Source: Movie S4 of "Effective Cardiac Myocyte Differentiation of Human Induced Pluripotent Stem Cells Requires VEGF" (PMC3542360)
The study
The authors take human induced pluripotent stem cells (hiPSCs) through a cardiomyocyte differentiation protocol: a monolayer on Matrigel gets Activin A and BMP-4 for 24 hours, then VEGF (5 or 10 ng/mL) for 72 hours, then RPMI1640 with B27. They test it on two lines, one from cord blood cells and one from skin fibroblasts.

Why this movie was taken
It is the earliest of three movies of the PCBC16iPS line (neonatal dermal fibroblasts reprogrammed with non-integrating Sendai virus, transgene-free), following the living culture over several days. It shows a sheet of differentiated cells, probably a little under two weeks into differentiation (inferred; the exact day is not given). Single panel, apparently transmitted light; no stain or fluorescent reporter is mentioned, so the brown and dark tones are not known to report a marker. Magnification 25x; no scale bar or clock; frame interval and real duration not stated.

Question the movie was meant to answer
Does the cell sheet show any movement at this stage, and if so, where and with what timing?

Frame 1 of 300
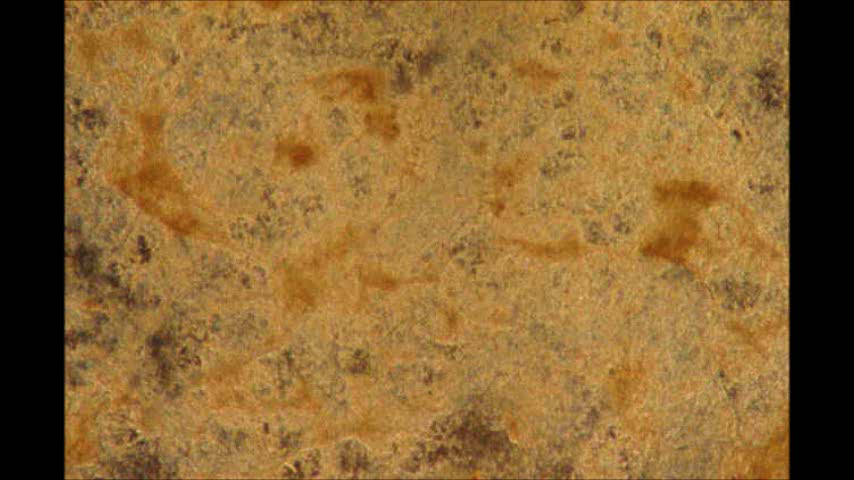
The culture is a confluent sheet of fibroblast-derived iPSC progeny, pushed through mesoderm by Activin A and BMP-4 and then toward cardiac fate in VEGF and B27. In other hiPSC cultures at this stage, such sheets mix cardiomyocytes with fibroblast-like, endothelial and undifferentiated cells. Known young cardiomyocytes fire spontaneously: membrane and calcium-store oscillations depolarise them, calcium enters and is released from stores, and myosin pulls on immature sarcomeres. Gap junctions pass the depolarisation to neighbours, while adhesions drag passive cells along. The movie therefore asks whether any part of this sheet moves, and whether separate parts share one rhythm, which would suggest electrical coupling, or keep their own.

A single frame cannot show contraction, so the sheet's activity is still unknown. The cells are packed so tightly that individual borders are hard to make out. Several denser, smooth patches, some drawn out into bands or strands, probably mark places where cells have piled into thicker ridges. They could be cardiomyocyte-rich, but without a marker their identity is open. The dark granular clusters scattered between them are probably dead or rounded cells and debris, common after cytokine induction, and will serve as natural tracers if the tissue beneath them pulls.

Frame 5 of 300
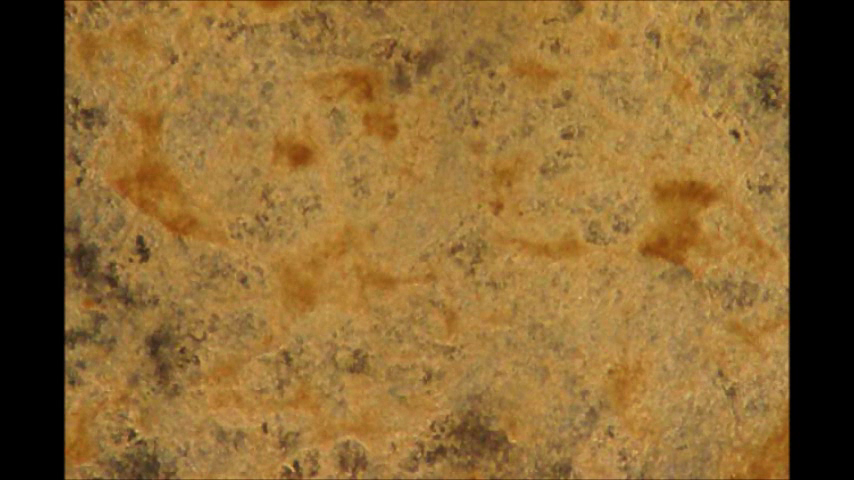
The sheet shows no contraction that can be told from a shift of the whole view. Bands, patches and dark clusters, including those in parts of the sheet that look passive, all slide the same way by about 0.2% of the field's width and settle by the end, keeping their spacing. A bump of the dish or camera would do this; shortening cells would change the spacing. The fine grain over the cells smooths out, but that is video compression settling, not a change in the cells.

This does not yet tell us whether the tissue is quiescent. Young hiPSC-derived cardiomyocytes in other cultures often beat slowly, resting between beats while calcium is pumped back into stores and out of the cell and the pacemaking membrane drifts toward threshold. A few frames, with no known interval, could fall within such a pause. Alternatively, this area may hold few contractile cells, or their myofibrils may be too immature to move the sheet visibly. A brief shift that recurs and returns to the same resting position would favour beating.

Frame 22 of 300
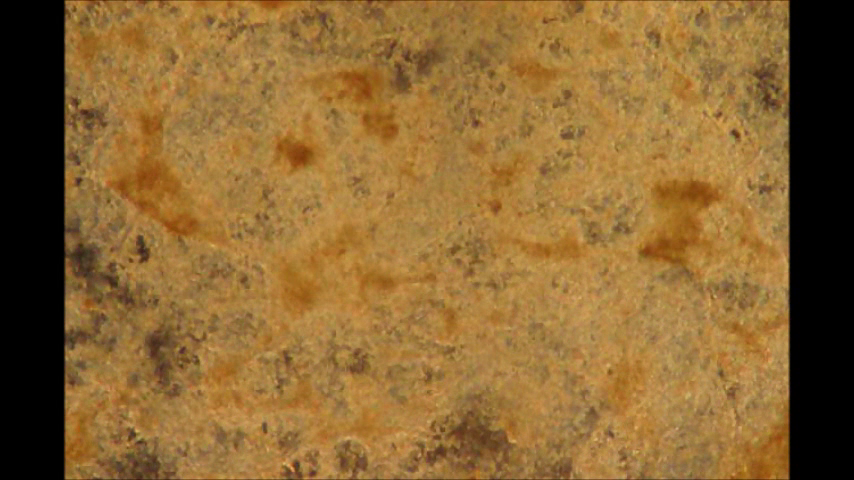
The sheet is contractile: separate parts of it shorten and lengthen at different moments in this interval. Tissue at the far edge beyond the paired dense patch shortens first, by about 3% in area. A few frames later the tissue between the thin strand and the paired patch lengthens, and the patch's lower corner slides away from the upper band, widening the gap between the bands by about 2%. That is the narrowing of its lower half, and it looks like relaxation. Near the end, tissue around the small compact patch across the sheet shortens within a few frames.

The dark clusters in passive parts of the sheet do not move, so neither drift nor a change of focus explains this. Calcium-triggered shortening of cardiomyocytes is the likely cause, though nothing here reports calcium or voltage. Each region has acted only once so far, so a rhythm, and a link between the regions, remain open.

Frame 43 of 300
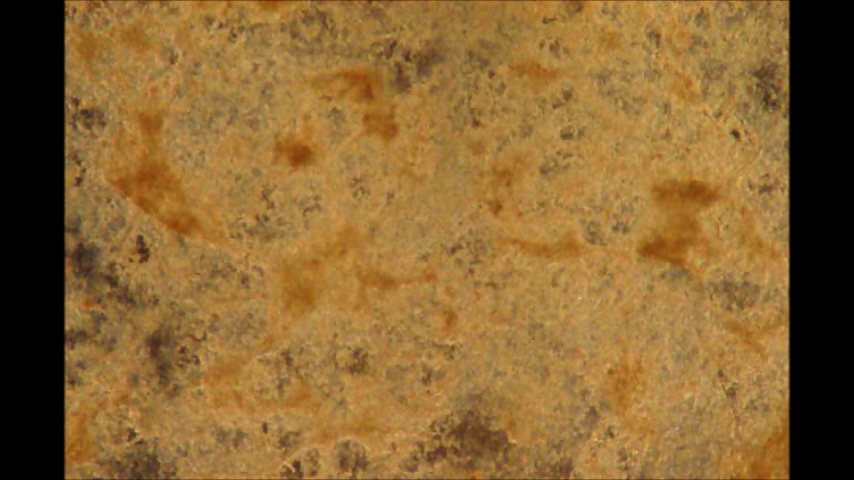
A wave of shortening crosses the sheet, and neighbouring regions contract one after another rather than together. After the tissue around the small compact patch, the base of the central tissue shortens, then its thin tail, whose tip and the small patch beyond it come about 3% closer. The thin strand and the upper arm of the broad patch follow at nearly the same time, in opposite directions from the start. The tissue around the granular cluster comes next, and at the very end the paired patch's lower corner, already drawn toward the strand, begins to jerk toward its upper band. The strand region loses about 4% of its area.

An orderly spread from neighbour to neighbour is what excitation passing through gap junctions would produce. Movement reports force, not voltage, however, and in other hiPSC-cardiomyocyte sheets the order of contraction does not strictly follow the order of excitation (PMC7511828). Dark clusters in the passive areas stay still, so some of the sheet is neither contracting nor being towed far.

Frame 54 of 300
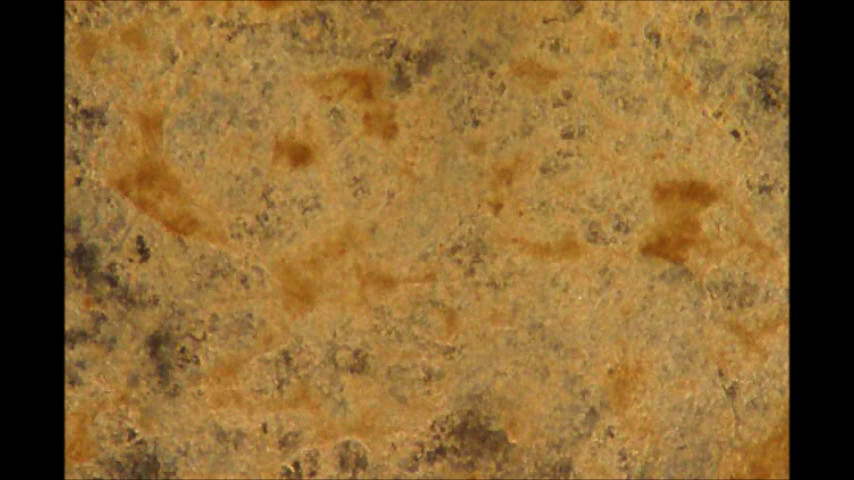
The shortening wave passes through the paired dense patch and moves on beyond it. The patch's lower half is pulled up toward its upper band, closing the gap between them by nearly 3%, just after the tissue around the neighbouring granular cluster has shortened. The patch itself shortens little, so it is probably being towed by that contractile neighbour; the fuller, crisper lower half is the visible result. The tissue above the patch shortens next, then the tissue around the granular cluster below it.

Behind the wave, the thin strand and the upper arm of the broad patch begin to lengthen. The strand region had shortened within about six frames, then held for most of the next fifteen, and now lets go more slowly. Fast shortening, a hold and slower release suit calcium-activated myosin followed by calcium removal. The corner's pull and hold show that force does reach neighbours.

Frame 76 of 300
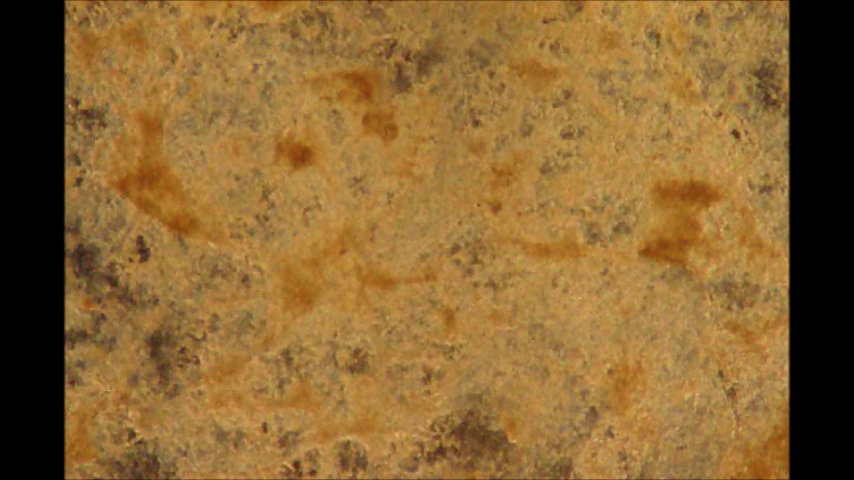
The sheet begins a second beat by the same route as the first. The old wave reaches the far edge early in the interval. The tissue around the granular cluster then relaxes, and the paired patch's lower corner, released, slides away from the upper band. This is why its lower half thins and the joining tissue pales: the patch is being stretched back to its resting form.

Almost at once the tissue around the small compact patch shortens again, about 45 frames after its last shortening, and the central tissue's base and tail follow at the delays seen before. Recurrence in the same order favours spontaneous beating from a steady pacemaker near the compact patch, either in view or just outside the plane or field, over independent islands. If the movie plays at 30 frames per second, a guess, one cycle lasts about 1.5 seconds.

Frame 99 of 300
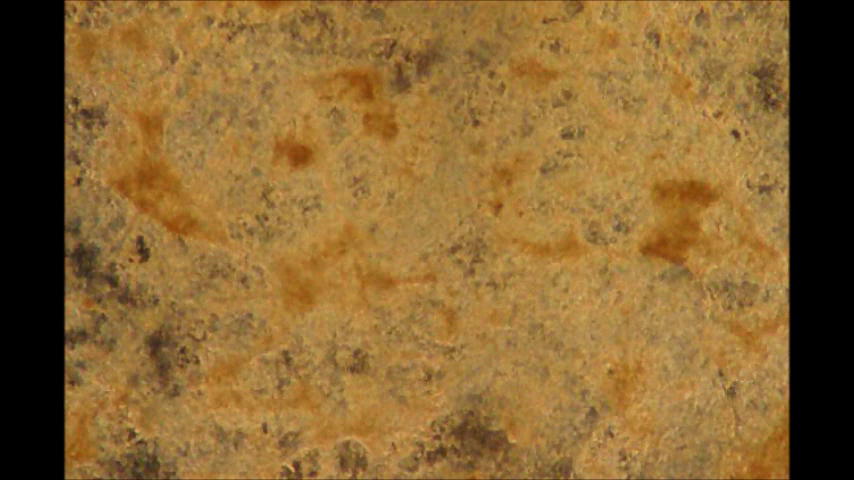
The second contraction wave travels through the strand to the paired patch and repeats the delays of the first. The strand and the upper arm of the broad patch shorten early in the interval, the tissue around the granular cluster about five frames later, and the paired patch's lower corner jerks toward the upper band soon after that, closing their gap by over 3%. So the refilled look of the lower half is a pull, not a relaxation. The tissue above the patch and around the cluster below it shorten next, and the strand begins to lengthen by the end.

The corner, strand and granular cluster all shift and come back with each beat, so neighbours are tugged. The dark clusters in passive areas do not move, which excludes drift, and the sharpening of fine texture is too widespread and too simultaneous to make a travelling sequence. Shared period and fixed delays now support coupling across the moving part of the sheet.

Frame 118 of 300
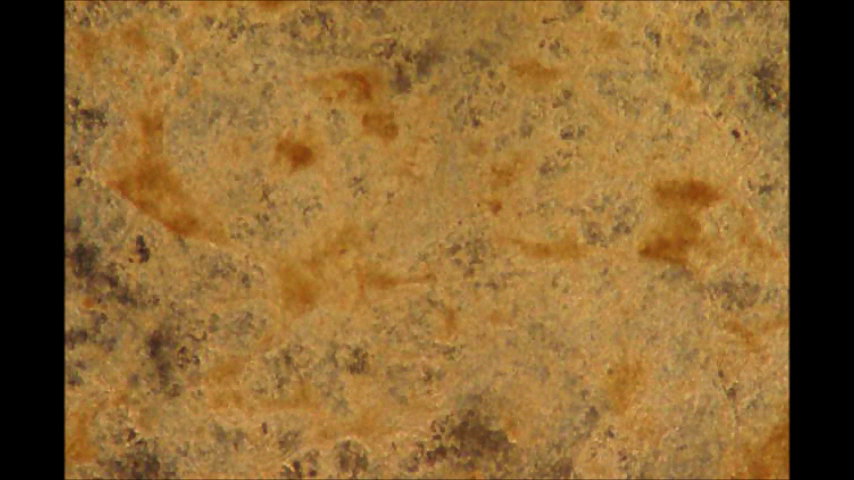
The sheet finishes one beat and starts the next, and the two overlap. The last wave ends with shortening at the far edge. Tissue around the granular cluster then relaxes, letting the paired patch's lower corner slide away from the upper band within a few frames; the gap widens by nearly 3%, so the lower half looks thin. At nearly the same time the tissue around the small compact patch shortens for the third time, about 45 frames after the second, and the central tissue's base follows about five frames later.

The thinning is a release, although it looks abrupt, because the tissue holding the corner lets go and the stretched neighbours pull it back. The granular cluster beside the patch shifts with these changes, so the looser form it takes comes at least partly from movement. The same order for a third time makes a chance alignment of separate pacemakers less likely than conduction between neighbouring cells.

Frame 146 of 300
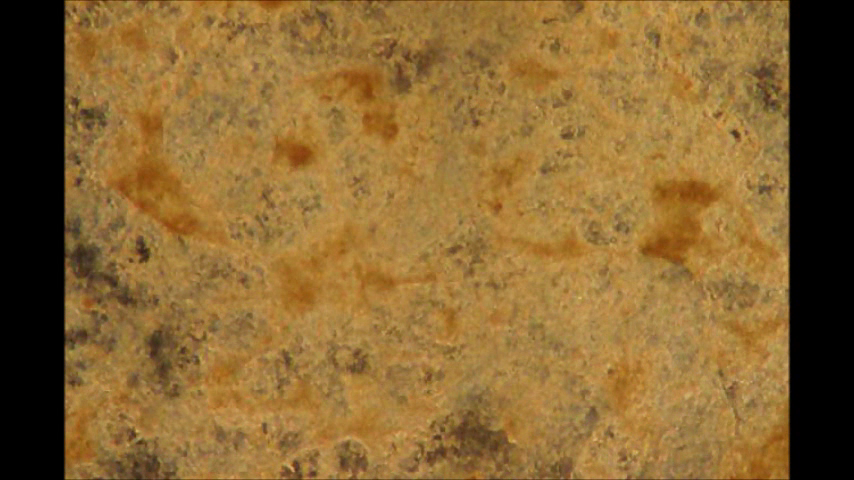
The third wave of shortening crosses most of the sheet within this interval. It runs from the central tissue's thin tail to the strand, with the upper arm of the broad patch contracting in parallel, then through the tissue around the granular cluster to the paired patch. There the lower corner is pulled toward the upper band and the lower half becomes full. The tissue above the patch and then the tissue below it shorten, while the strand relaxes behind them. The late change in the central strand and broad patch is therefore part of the beat, with their own fixed delays.

The wave is slow, taking roughly 20 frames from tail to the tissue below the patch, or about 0.7 seconds at 30 frames per second (a guess). In one human stem-cell-derived cardiomyocyte monolayer, excitation travelled at about 35 mm per second at day 18 (PMC5339708), which would cross a few millimetres in about 0.1 second. Sparse gap junctions or narrow bridges between contractile islands probably delay it here, although the scale is unknown.

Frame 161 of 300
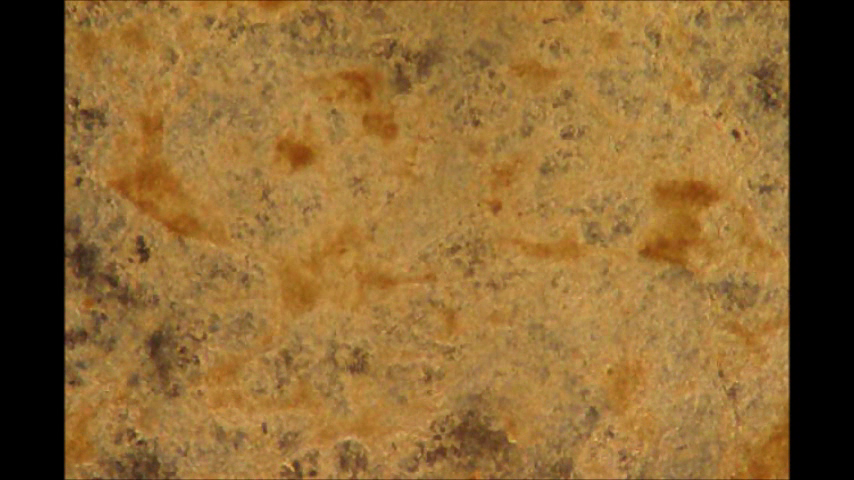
A fourth beat starts before the third has fully left the sheet. The far edge shortens at the start of the interval and is still short when the tissue around the small compact patch contracts again, about 45 frames after its last contraction, followed by the central tissue's base. In between, the tissue around the granular cluster relaxes and the paired patch's lower corner slides away from its upper band, widening the gap by about 3% and thinning the lower half.

Fullness of the patch is thus the contraction of its neighbours and thinness their relaxation. Because the wave takes most of a cycle to cross, some part of the field is always active and the sheet never pauses as a whole, which hides the rhythm from anyone looking for one common twitch. The sharpening of the small compact patch fits its own shortening. Cells resting ahead of the wave have time to recover and fire again each cycle.

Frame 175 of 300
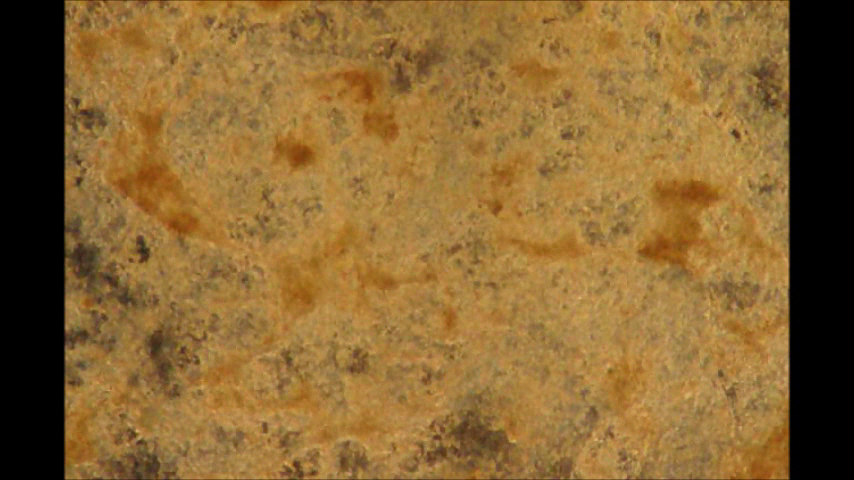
The fourth wave moves through the central strand, which behaves as contracting or firmly pulled tissue. The strand's base and tail keep their spacing to within about 1%, but the tail and the small patch beyond it come more than 3% closer early in the interval. That patch's denser, more compact look therefore accompanies a real shortening of the tissue between them. The upper arm of the broad patch and the thin strand leading to the granular cluster shorten a few frames later, and the tissue around that cluster is shortening by the end.

The paired patch stays thin because the wave has not reached it; its turn comes about 24 frames after the compact patch's. Timing that differs by place but not from beat to beat points to one excitation delayed between coupled regions, rather than several unrelated pacemakers.

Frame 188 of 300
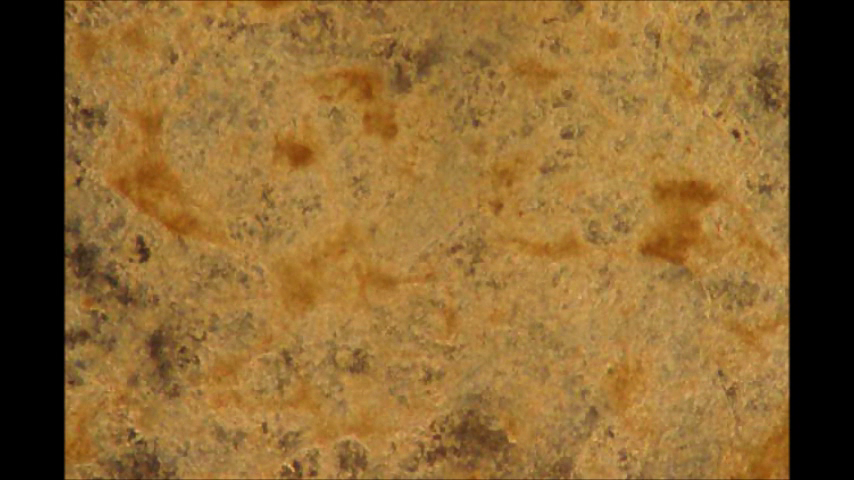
The fourth wave reaches the paired dense patch and pulls its lower half toward the upper band for the fourth time, on schedule. Tissue around the granular cluster shortens at the start; near mid-interval the patch's lower corner jerks inward, narrowing the gap between the bands by about 3%, so the lower half thickens and darkens. The tissue above the patch and then around the cluster below it contract in turn.

The broad patch on the far side is doing the opposite at this moment. It contracted earlier in this same beat, and its pointed corner and tapering tail now slide back as the tissue beside its upper arm relaxes, which accounts for its more drawn-out lower end. The two patches share a period but not a phase, as expected when excitation reaches them along paths of different length. Fine borders sharpen elsewhere too, but the back-and-forth displacement is confined to the active parts of the sheet.

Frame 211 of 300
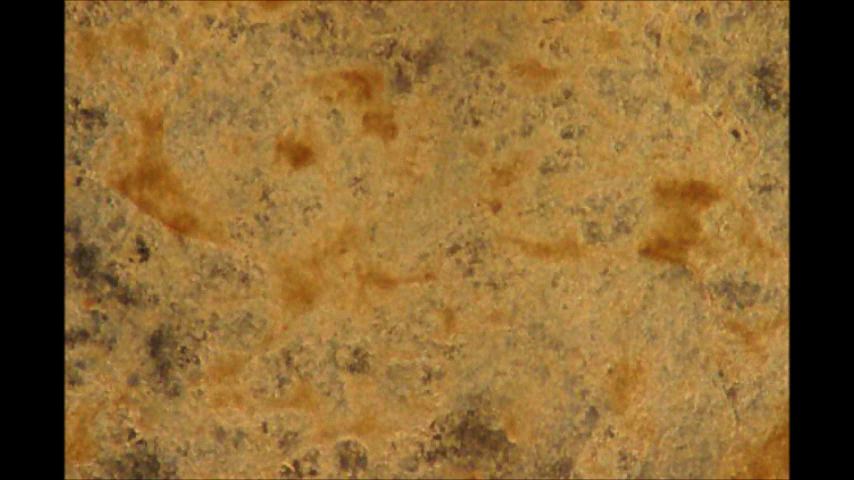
The fourth wave ends and the fifth begins in this interval. As the strand relaxes, the far edge shortens; then the tissue around the granular cluster lets go, and the paired patch's lower corner slides away from the upper band, widening the gap by about 3%. The lower half thins and stays thin. Within a few frames the tissue around the small compact patch contracts, then the base of the central tissue and, near the end, its thin tail.

The late change in the central strand is the next beat arriving there, about seven frames after the compact patch. Its lag is the same in every cycle, so it speaks for delayed conduction rather than independent activity. Excitation crosses other hiPSC-cardiomyocyte sheets faster than this, so the link between regions here is probably weak, with few gap junctions or non-muscle cells between them.

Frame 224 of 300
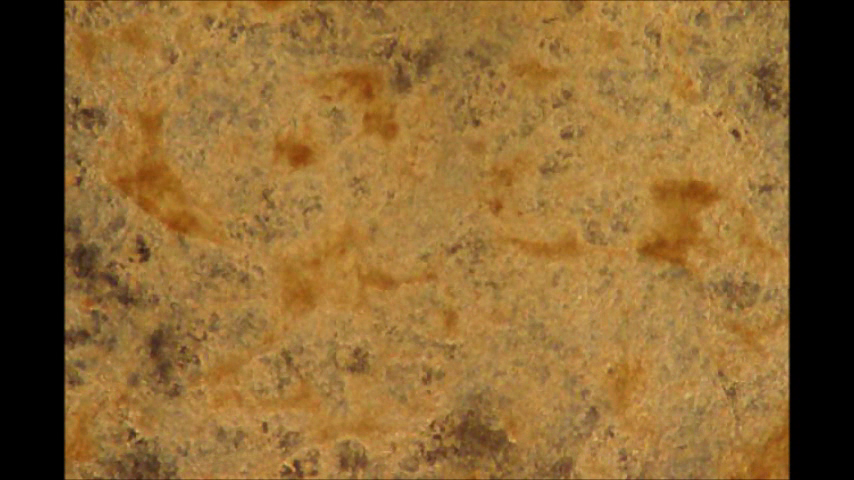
The fifth contraction wave reaches the broad patch and the thin strand at nearly the same time, on opposite sides of its starting region. The tissue at the broad patch's upper arm shortens, and the patch's pointed corner and tapering tail are both carried toward that arm. The arm and corner come closer by about 1.5%, while corner and tail keep their own spacing. The broad patch is thus largely towed as one piece, which explains its mottled interior and crisper edge without shortening along its lower length.

The strand shortens two frames later, and the tissue around the granular cluster follows by the end. The paired patch stays thin, waiting for the wave. Both branches keep the delays they had in earlier beats, as excitation spreading outward from one region would, although movement alone does not show the electrical path.

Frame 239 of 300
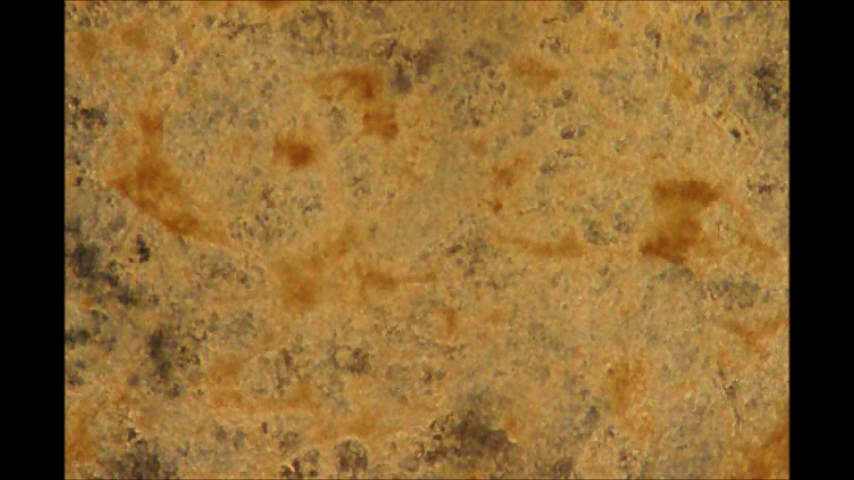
The fifth wave pulls the paired patch full and travels on to the far edge. Soon after the start its lower corner jerks toward the upper band, closing the gap by about 3%; the tissue above the patch follows, then the tissue around the cluster below it, and finally the far edge. The corner shifts and is held there, so the force is passed to attached tissue rather than absorbed out of sight.

Meanwhile the regions activated earlier relax: first the central tissue and its thin tail, then the strand and the upper arm of the broad patch. The central strand's better-defined base and tail at this time accompany its lengthening, not a contraction shared with the paired patch. A front of shortening followed by a trailing zone of relaxation is what a travelling wave of calcium-driven contraction would look like, with about 45 frames between beats.

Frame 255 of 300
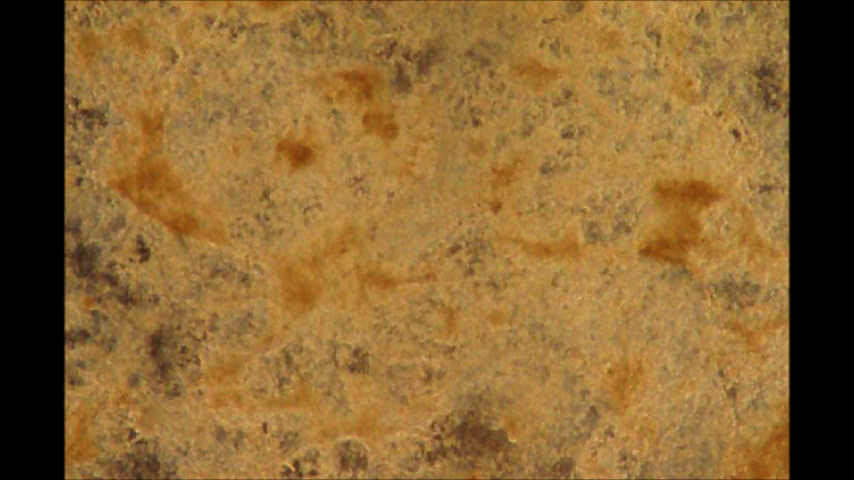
The sheet passes from the fifth beat to the sixth with its timing unchanged. The tissue around the granular cluster relaxes early, and the paired patch's lower corner slides back from the upper band near mid-interval, widening the gap by about 3%. The patch has been full for about 20 of each 45 frames, the time its contractile neighbours stay short, so fullness is contraction and thinness relaxation.

About one frame later the tissue around the small compact patch shortens, then the central tissue's base, and its tail by the end. The sharpening of the compact patch is therefore the start of a new wave, and its near-coincidence with the release of the paired patch repeats every cycle only because the wave takes about half a cycle to get from one to the other and the hold lasts about as long. Six starts at 45 to 47 frame spacing indicate a steady pacemaker.

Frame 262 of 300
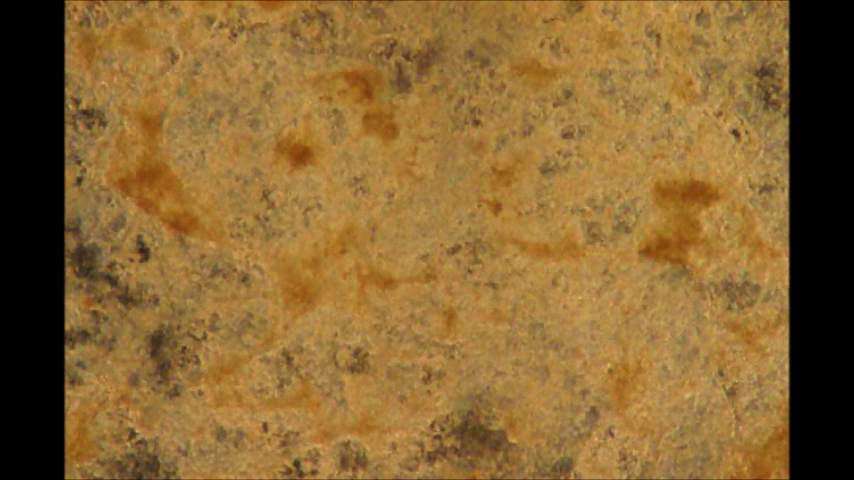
The sixth wave spreads out from the central tissue to the broad patch. The tail and lower arm of the central tissue have just shortened; near the end, the tissue at the broad patch's upper arm contracts, bringing the arm and pointed corner over 1% closer and carrying corner and tapering tail along together. The mottled interior and better-defined arm accompany this pull, as they did one beat earlier. On the other side of the sheet, the strand begins to shorten at almost the same frame.

The paired patch stays thin, since the wave reaches it about nine frames after the strand. Its quiet here is a delay, not a lack of connection: the two patches have kept the same offset through every beat. The broad patch is probably moved mostly by contractile tissue beside its upper arm.

